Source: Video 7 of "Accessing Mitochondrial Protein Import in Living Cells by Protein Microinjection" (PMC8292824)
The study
The authors microinject purified fluorescent proteins into the cytoplasm of living cultured human cells and follow by confocal microscopy where the protein goes over time, as a way to study protein transport into mitochondria.

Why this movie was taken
It tests the role of the inner mitochondrial membrane potential. A HEK293 cell stably expressing MTS-Dendra2, a fluorescent protein located in mitochondria, was pre-treated with 50 µM CCCP, an uncoupler that dissipates this potential. It was then injected with SNAP-tag protein carrying a mitochondrial targeting sequence (MTS) and labelled with the dye Rho14. Left panel: mitochondria (MTS-Dendra2, green). Centre: injected MTS-SNAP-tag protein (red). Right: merge, where overlap looks yellow. Frames are 2 min apart; the printed clock (hours:minutes) runs from 00:00 to 03:18 after injection. Live imaging at 37°C, 100× objective. Scale bar 10 µm.

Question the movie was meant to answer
When the membrane potential is disrupted, how is the injected protein distributed in the cell relative to the mitochondria, and do its distribution or the appearance of the mitochondria change over time?

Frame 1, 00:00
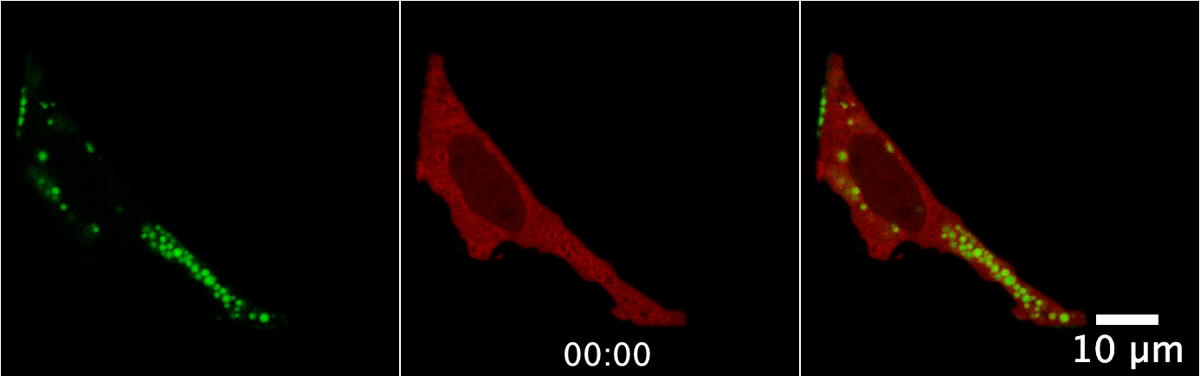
The cell's mitochondria are already rounded into separate spheres, and the injected MTS-SNAP-tag fills the cytosol around them without entering visibly. Normally, the TOM complex recognises a positively charged MTS and passes the protein to TIM23. The inner-membrane potential, negative on the matrix side, then draws the MTS across before an ATP-driven motor completes import. CCCP carries protons across that membrane and collapses the potential, so the experiment asks whether a ready-made precursor can still get in.

MTS-Dendra2 presumably entered before CCCP treatment and so still marks the mitochondria. They are spheres of roughly 1–1.5 µm, packed in the long process and sparse around the nucleus, rather than the tubular network of untreated cells of this line. In other cells, uncoupled tubes shorten into spheroids within minutes without needing fission (PMC5762872), while over longer times OMA1 and DRP1 shift the balance from fusion to fission (PMC5346411). Either could have produced these spheres before imaging.

Many of the spheres in the process are dark holes in the SNAP-tag signal, some with a slightly brighter rim. The matrix therefore excludes the protein, and the rim could be precursor held at the surface. A first time point cannot separate a block from import that has not yet had time to occur: in an untreated cell of the same study, mitochondria are also slightly darker than the cytosol at injection. The nucleus is dimmer than the cytoplasm. The row of mitochondria beyond this cell's edge probably belongs to an uninjected neighbour.

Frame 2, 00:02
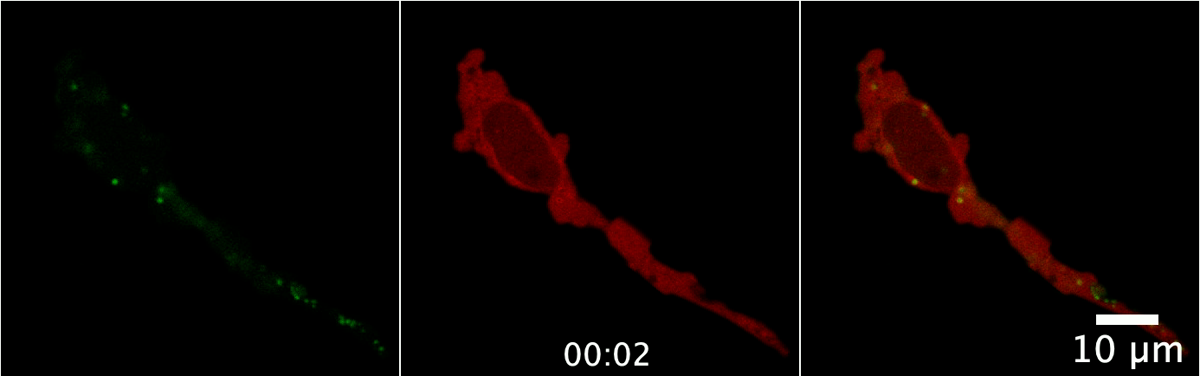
The injected MTS-SNAP-tag stays cytosolic while the cell's outline becomes lobed. Rounded, protein-filled bulges without visible mitochondria flank the nucleus and the process, resembling blebs. Blebs form when cortical actomyosin pressure pushes out membrane that has come away from the cortex, and they can inflate in under a minute. Injection stress or CCCP-driven ATP loss might weaken that attachment. The cell still retains soluble protein and keeps it low in the nucleus, so there is no sign of gross rupture.

Far fewer MTS-Dendra2 spheres are in focus, and the crowded part of the process shows only a haze. A shifted optical plane and field probably explain most of this: the neighbour's row also vanishes, the nucleus is displaced by about 8 µm, and the process reaches roughly 15 µm farther from it, too quickly for ordinary outgrowth. Dendra2 leaking from mitochondria should spread more widely than this local haze. One sphere at the neck of the process carries a SNAP-tag rim around a dim centre, as if precursor sits at its surface but not inside. Two minutes is still too short to establish an import block.

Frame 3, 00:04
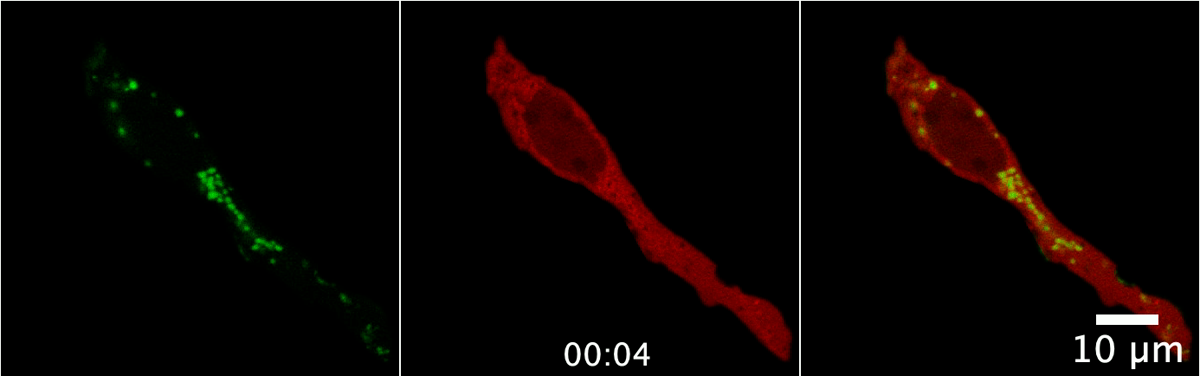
The bulges around the nucleus are gone and the process has lost its narrow waist, so the cell outline is smoother. This fits bleb retraction, in which actin and myosin reassemble under the detached membrane and pull it back within a minute or two. Because that needs ATP, glycolysis probably still supplies some despite CCCP, although a new optical plane could explain part of the change.

MTS-Dendra2 spheres again crowd the neck of the process, supporting the view that their earlier loss was mainly a focus effect; about half of the resolved ones are still nearly round. The injected MTS-SNAP-tag still fills the cytosol, and small dim holes are again visible in it among these mitochondria, as at 00:00. On average the spheres are dimmer at the centre than in a rim about 0.5 µm out. The precursor therefore seems excluded from the interior of at least some mitochondria while perhaps gathering at their surface. This is better evidence for blocked import than merely uniform signal, though still early.

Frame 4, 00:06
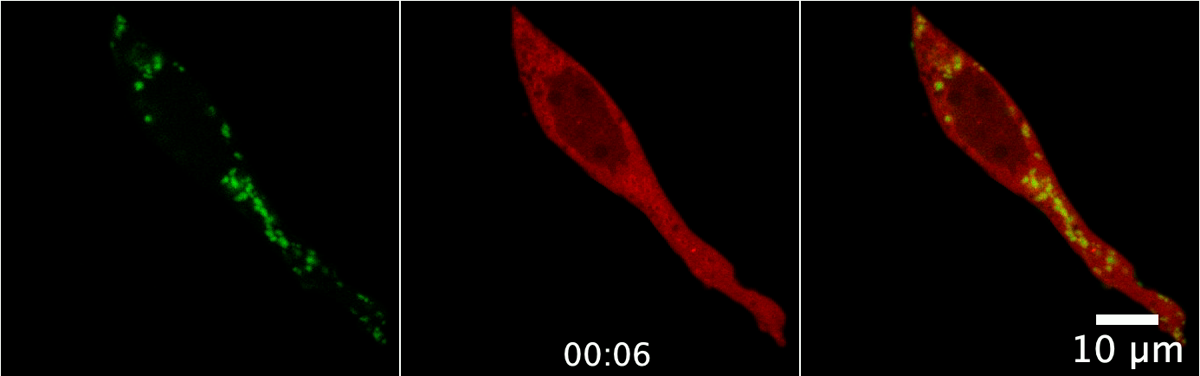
The mitochondria begin to change shape while the injected MTS-SNAP-tag remains cytosolic. MTS-Dendra2 objects that were mostly round dots at 00:04 now include many short, elongated pieces; about a fifth are still nearly round, against about half before. Spheres may be relaxing into rods, as could happen if swelling or uncoupling eased, although newly focused mitochondria at the nuclear end also contribute. They are still separate pieces.

More small dim holes are resolved in the SNAP-tag signal at the nuclear end. Some match MTS-Dendra2 spheres, and one beside the nucleus has a slightly brighter rim. The rim would fit precursor recognised by TOM but stalled at the surface without the potential to pull it inward, although it is close to the resolution limit. Holes without a clear sphere could be other vesicles. The cell body has become a smooth spindle and no bulges have returned, so its cortex is probably holding under tension.

The nucleus still holds less SNAP-tag, about 0.6 of the cytosolic level, with darker patches that are probably nucleoli. In the same study, SNAP-tag without an MTS fills the nucleus slightly more brightly than the cytosol, so the MTS probably keeps this protein out by binding it to cytosolic chaperones or membranes.

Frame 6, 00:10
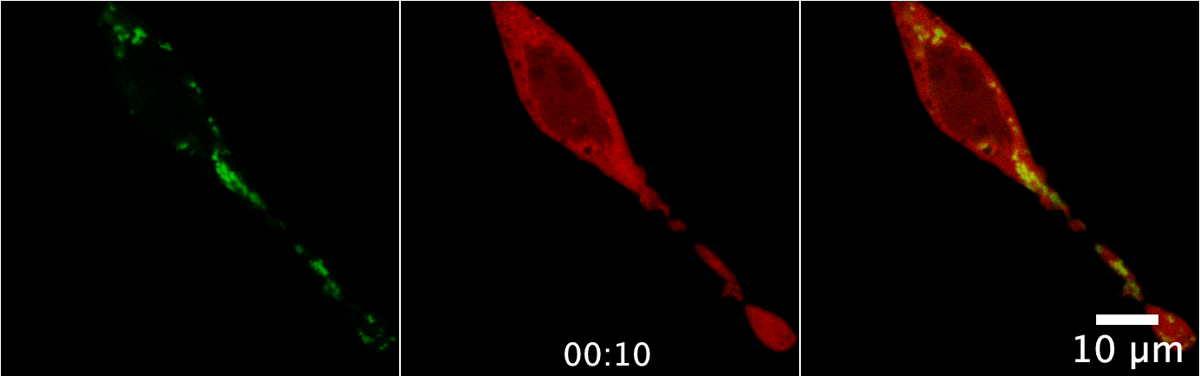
The process is thinning and beading while the injected MTS-SNAP-tag stays cytosolic. The process first narrowed into a slender strand over two minutes, then by 00:10 it shows as separate swellings, with a gap beyond the neck and a club-shaped tip. This resembles pearling, in which membrane tension squeezes a tube into beads once its cytoskeleton no longer holds it open. Pull from the cell body, which has shifted slightly away from the tip, and ATP loss under CCCP could both contribute. Very thin bridges or stretches leaving the focal plane could make a continuous process look severed. The swellings keep cytosolic signal about as bright as the cell body's, so their membranes are probably sealed.

MTS-Dendra2 mitochondria crowd into the neck and sit within the distal swellings, now mostly as elongated short pieces rather than spheres. The SNAP-tag no longer shows them as holes: it is slightly brighter over them than in nearby cytosol, by a tenth or somewhat more. Precursor bound at their surface or a trace of import would fit, but local cell thickness or Dendra2 bleed-through could add to so small an excess. The most distinct SNAP-tag hole, beside the nucleus, lies next to a mitochondrion rather than matching it, so it is probably a vesicle or vacuole.

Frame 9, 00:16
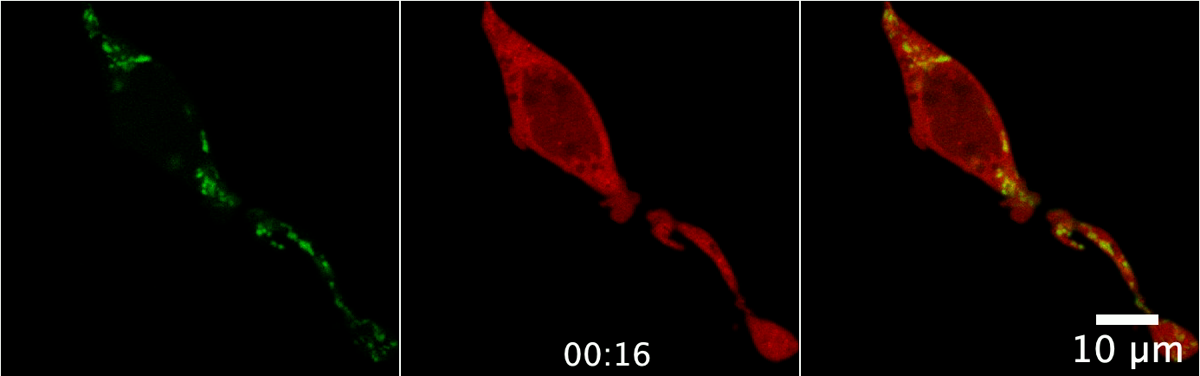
The process is reshaping rather than simply breaking into fixed beads, and it now seems to be losing tension. Near the neck, a swelling packed with MTS-Dendra2 mitochondria appears by 00:12 and persists at 00:14. By 00:16 it is no longer separate: the cell body ends in lobes, and across a gap the distal segment has a hooked end containing mitochondria. The swelling probably joined that segment, though thin links outside the focal plane could hide the true connections.

The cell body has moved a few micrometres toward the tip while the distal segment has bowed, as a slackening tether would. This weakens my earlier idea that pull from the cell body sustains the beading. The neck lobes and a new bulge on the cell's flank suggest renewed blebbing from a weakened cortex.

The injected MTS-SNAP-tag remains mostly diffuse in the cytosol. The faint excess over the mitochondria persists, on the order of a tenth above nearby cytosol, too little to make them stand out and more in keeping with surface binding or trace import than with efficient import.

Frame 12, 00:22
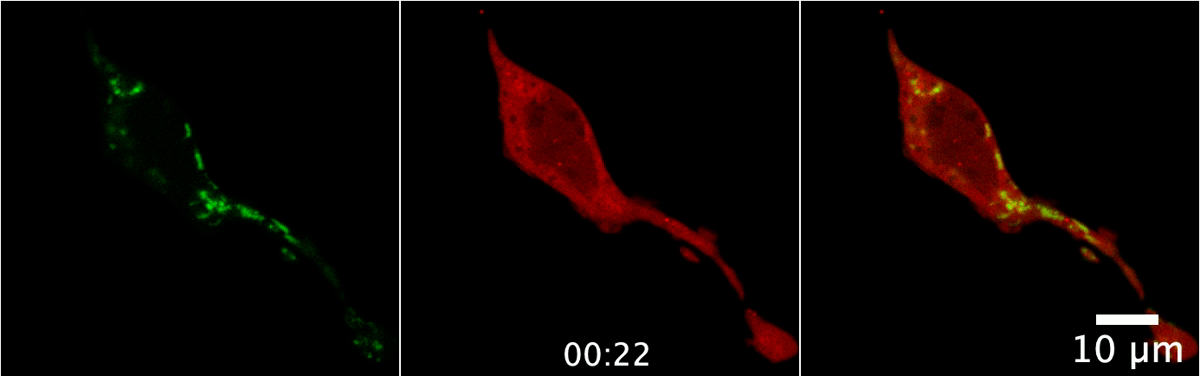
The process was probably never severed: by 00:20 cytosol containing MTS-SNAP-tag runs unbroken from the neck into it, and MTS-Dendra2 mitochondria line up through the former gap. The gap was still present at 00:18, so a link outside the focal plane probably came back into view, perhaps as the process straightened; resealing of two cut ends is much less likely. This weakens my pearling explanation, although the narrow junction with the distal club still opens and closes. The hooked end now appears as an isolated islet holding a mitochondrion, probably a side branch joined out of plane.

The flank bulge is gone by 00:18 and the neck lobes by 00:20, but a small new bulge forms at the neck by 00:22. The cortex therefore still seems able to retract blebs.

The injected protein remains mainly diffuse, with the same slight excess, about a tenth, over mitochondria that are still short pieces. This does not yet establish a block: in an untreated cell of the same study, mitochondria hardly stand out at 20 minutes either. SNAP-tag without an MTS instead stays about a tenth dimmer over mitochondria, so the MTS probably favours contact with them. A few tiny SNAP-tag puncta, some over the nucleus, may be aggregates.

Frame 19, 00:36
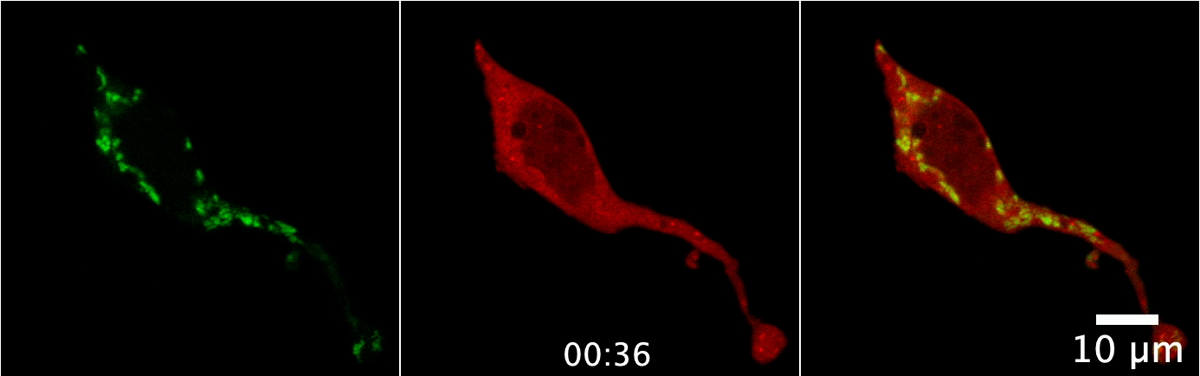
The injected MTS-SNAP-tag remains cytosolic at 36 minutes, so the import block begins to look real. In an untreated cell of the same study, mitochondria are emerging in the SNAP-tag signal by this time, about a tenth to a fifth brighter than cytosol and rising; here the slight excess has instead fallen to about 7%. MTS-Dendra2 mitochondria along the flank beside the nucleus, hazy at 00:22, are now sharp, probably through refocusing. They remain short pieces, some clustered, and the cytosol around them shows no obvious matching SNAP-tag pattern. Small SNAP-tag puncta persist, but without a consistent match to mitochondria they look more like aggregates or endosomal material than import.

A round compartment about 2 µm wide becomes distinct at the nuclear edge by 00:32 and persists, excluding SNAP-tag and lacking Dendra2. It is probably a vacuole, perhaps a swollen endosome or lysosome, since CCCP also dissipates proton gradients there. It could instead have entered focus, as a fainter hollow was already nearby.

The distal club contracts from a broad teardrop into a smaller ball, as if losing adhesion. A thin cytosolic strand joins it at 00:28, is interrupted at 00:30 and is back by 00:32, supporting continuity through a link that leaves the plane. Neck protrusions come and go, then smooth out, so cortical remodelling continues.

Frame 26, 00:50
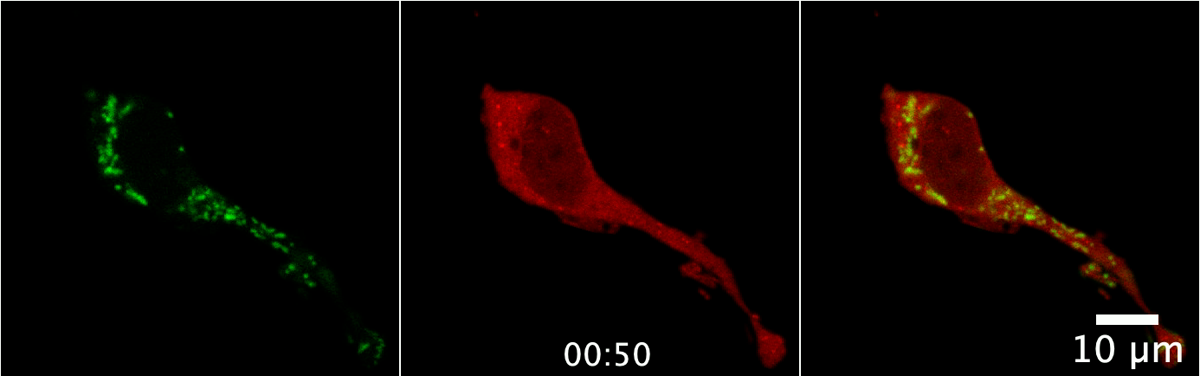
The cell is drawing in its pointed pole while the process at the other end stays extended. The tip retreats by about 7 µm in steady steps, leaving a blunt end with the nucleus bulging under a rounded shoulder. This fits loss of adhesion at that pole and contraction of the cortex behind it, which would need some remaining ATP.

From 00:46, a thin, dimmer flap holding MTS-SNAP-tag spreads from the flank near the neck, with small gaps by 00:50. It looks more like a ruffle or lamella than a round bleb, probably driven by actin. The process shows a gap at 00:40 but is continuous by 00:44, again favouring a link outside the focal plane.

MTS-Dendra2 mitochondria now reach farther along the in-focus process as separate dots and rods. The SNAP-tag remains diffuse, without a mitochondrial pattern, so the block still appears to hold at 50 minutes. Its puncta persist, especially near the retracting pole. The vacuole fades and reappears smaller, so its appearance depends at least partly on focus.

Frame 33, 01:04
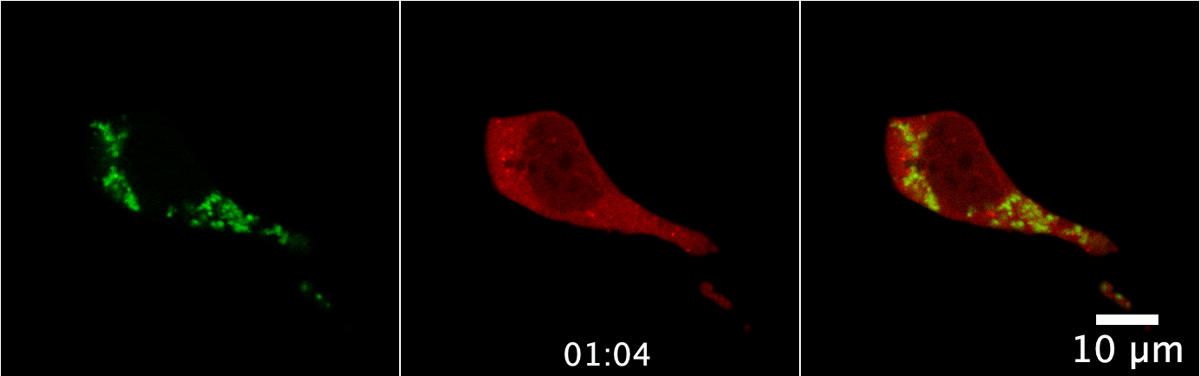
The in-focus process shortens and thickens, probably pulling back toward the cell body. It thins to a beaded strand near the club at 00:52, and the club is lost from view by 00:54. The process end then recedes quickly by 00:56, roughly 7 µm, before slowing into a blunt stump. Actomyosin contraction after lost adhesion would fit, but the mitochondria-bearing islet almost disappears at 00:56 and returns by 00:58, so focus exaggerates the loss, and I cannot tell whether the club detached.

The flank flap is mostly withdrawn by 00:56, and its small remnants smooth out by 01:04, fitting ruffle retraction. MTS-Dendra2 mitochondria gather into denser clumps at the widening neck and beside the nucleus, perhaps packed there by retraction rather than fused.

MTS-SNAP-tag stays diffuse at 64 minutes, only about 6% brighter over mitochondria than beside them. In an untreated cell of the same study, the figure is well over a third by now and the mitochondrial network is plain in the SNAP-tag signal, so import here appears blocked rather than late. The puncta, including one at the neck, do not consistently match mitochondria. Several dark compartments now cluster beside the nucleus, possibly swollen endolysosomes.

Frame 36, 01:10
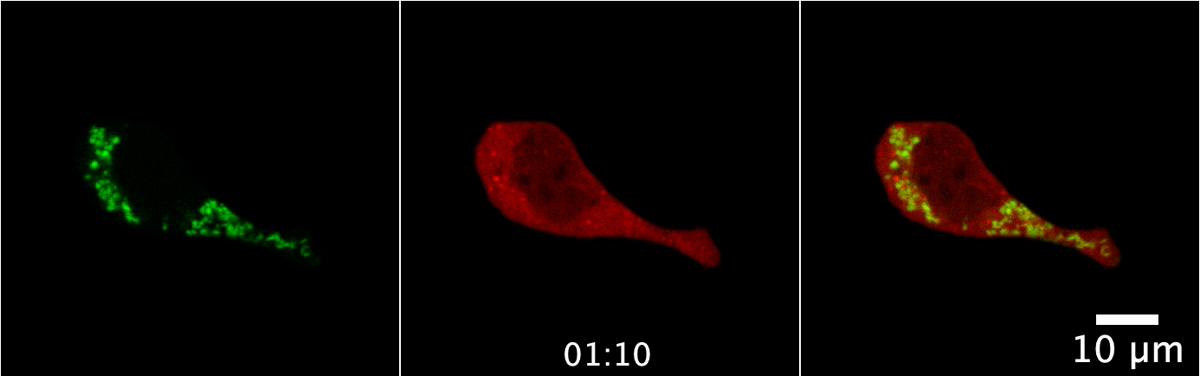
The cell's margin briefly roughens and then smooths, so its cortex is still remodelling. At 01:06, small knobs containing MTS-SNAP-tag fringe the cell along the retracted pole and the flank, with one apparently separate dot beyond it. They are mostly gone by 01:08, and the edge is smooth by 01:10. Small blebs or actin ruffles being withdrawn would fit, as would a brief view of protrusions nearer the coverslip.

The process flares into a foot at its end by 01:10 while its shaft narrows, perhaps because the tip is re-adhering; its rapid retraction has stopped. The mitochondria-bearing islet stays out of view, its fate unresolved.

One MTS-Dendra2 mitochondrion in the foot looks like an open ring at 01:10, where two separate dots lay at 01:08. A single bent rod, or two neighbours side by side, would look the same. Uncoupled mitochondria in other cells often appear ring-like but are mostly indented spheroids without a true hole (PMC5762872), so this one view says little about its real shape. The SNAP-tag remains diffuse without clear mitochondrial enrichment, consistent with blocked import. The row of dark compartments beside the nucleus largely fades, so my apparent cluster depended at least partly on focus.

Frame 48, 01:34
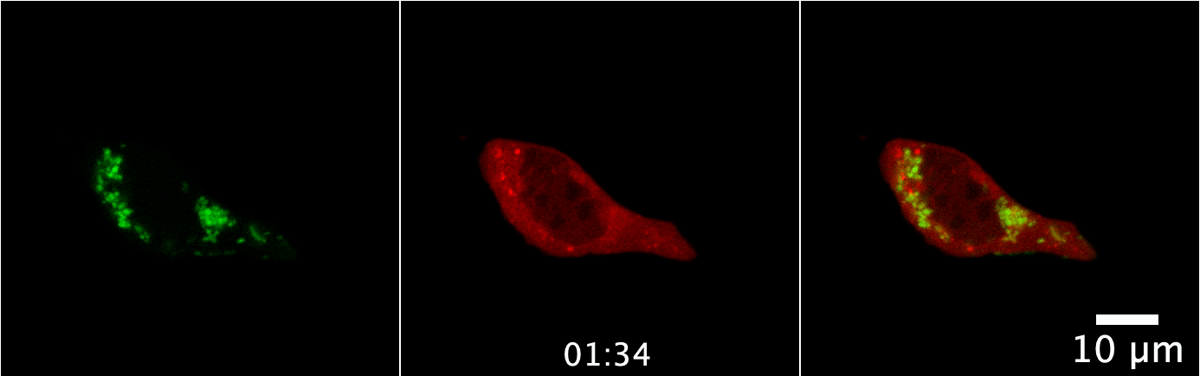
The cell is drawing its process back into the body, and its mitochondria gather beside the nucleus. The foot and narrow shaft persist until about 01:24, then merge into a short, broad taper by 01:26 that widens further by 01:34. This weakens my re-adhesion idea; slow actomyosin retraction fits better. A cytosol-filled patch lies off the flank at 01:18–01:24 and small knobs come and go at the retracted pole, probably ruffles or blebs joined out of plane.

MTS-Dendra2 mitochondria at the neck condense from a spread into a tight clump against the nucleus, leaving few in focus in the process. Retraction may pack them, or dynein may carry them inward; they remain short pieces. The ring-like form is not seen again.

The MTS-SNAP-tag stays diffuse, but its puncta become brighter and more numerous by 01:30–01:34, about 10–15 in the section against about 4 soon after injection. They lie mostly between mitochondria, so they are more likely aggregating precursor or endolysosomal material than import, which still appears blocked.

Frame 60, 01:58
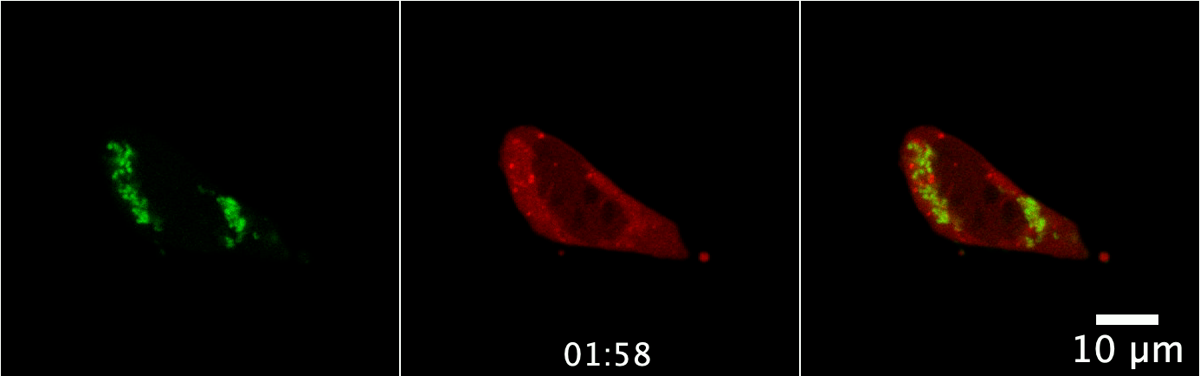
The cell has nearly absorbed its process and takes the form of a compact, broad-based spindle. A tapered process persists to about 01:46, then shortens and broadens by 01:50–01:54 and ends bluntly by 01:58, while a corner on the flank forms and is smoothed away. Loss of adhesion with continued cortical contraction still fits. Small bodies containing MTS-SNAP-tag appear outside the outline: a curved one beyond the retracted pole (on and off, 01:38–01:52), then others off the flank and just beyond the process end. They are probably membrane left on retraction fibres, or protrusions joined out of plane; shed vesicles are possible.

MTS-Dendra2 mitochondria now form two groups on opposite sides of the nucleus. The neck clump narrows against the nuclear edge and few remain in the taper, though they still look like packed short pieces rather than a re-fused network.

At nearly two hours, SNAP-tag remains diffuse. About 13 puncta now show in the section, and only about a tenth of them overlap mitochondria, although mitochondria cover nearly a third of the cytoplasm. They therefore avoid mitochondria rather than meeting them by chance and look like aggregates or endolysosomal material; import still appears blocked.

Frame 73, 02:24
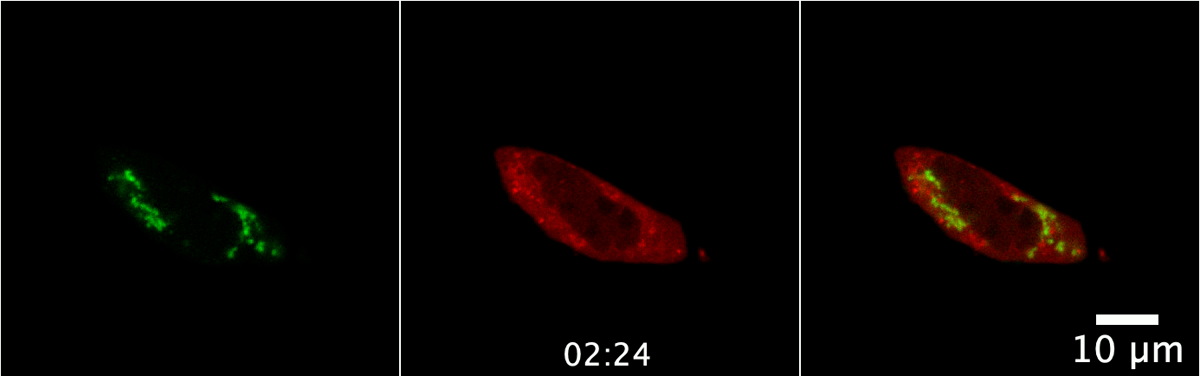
The cell is still reshaping. Its retracted pole sharpens and pushes out about 3 µm relative to the nucleus by 02:12, stays out until 02:22, then is back within two minutes, at 02:24, when the nucleus also jumps about 2 µm, so part of that return is displacement of the whole cell. The opposite end changes from a taper to a blunt edge. Continuing cortical contraction with weak, shifting adhesion would fit. The bodies beyond that end drop out of view at 02:12 and return, even as a pair by 02:18–02:20, as expected of remnants or fibres crossing the focal plane.

The MTS-Dendra2 clump loosens into an arc hugging the nucleus, and mitochondria reappear in the taper by 02:06–02:12 as separate short pieces. This reversibility supports packing rather than fusion, although refocusing may contribute. There is no return to a network.

MTS-SNAP-tag still fills the cytosol without outlining mitochondria. Its puncta multiply between them, from about 12 to 15–20 in the section; one overlaps a mitochondrion at the blunt end, but such overlap is rarer than mitochondrial crowding alone would give. Import therefore still appears blocked, with some precursor perhaps aggregating or entering endolysosomes.

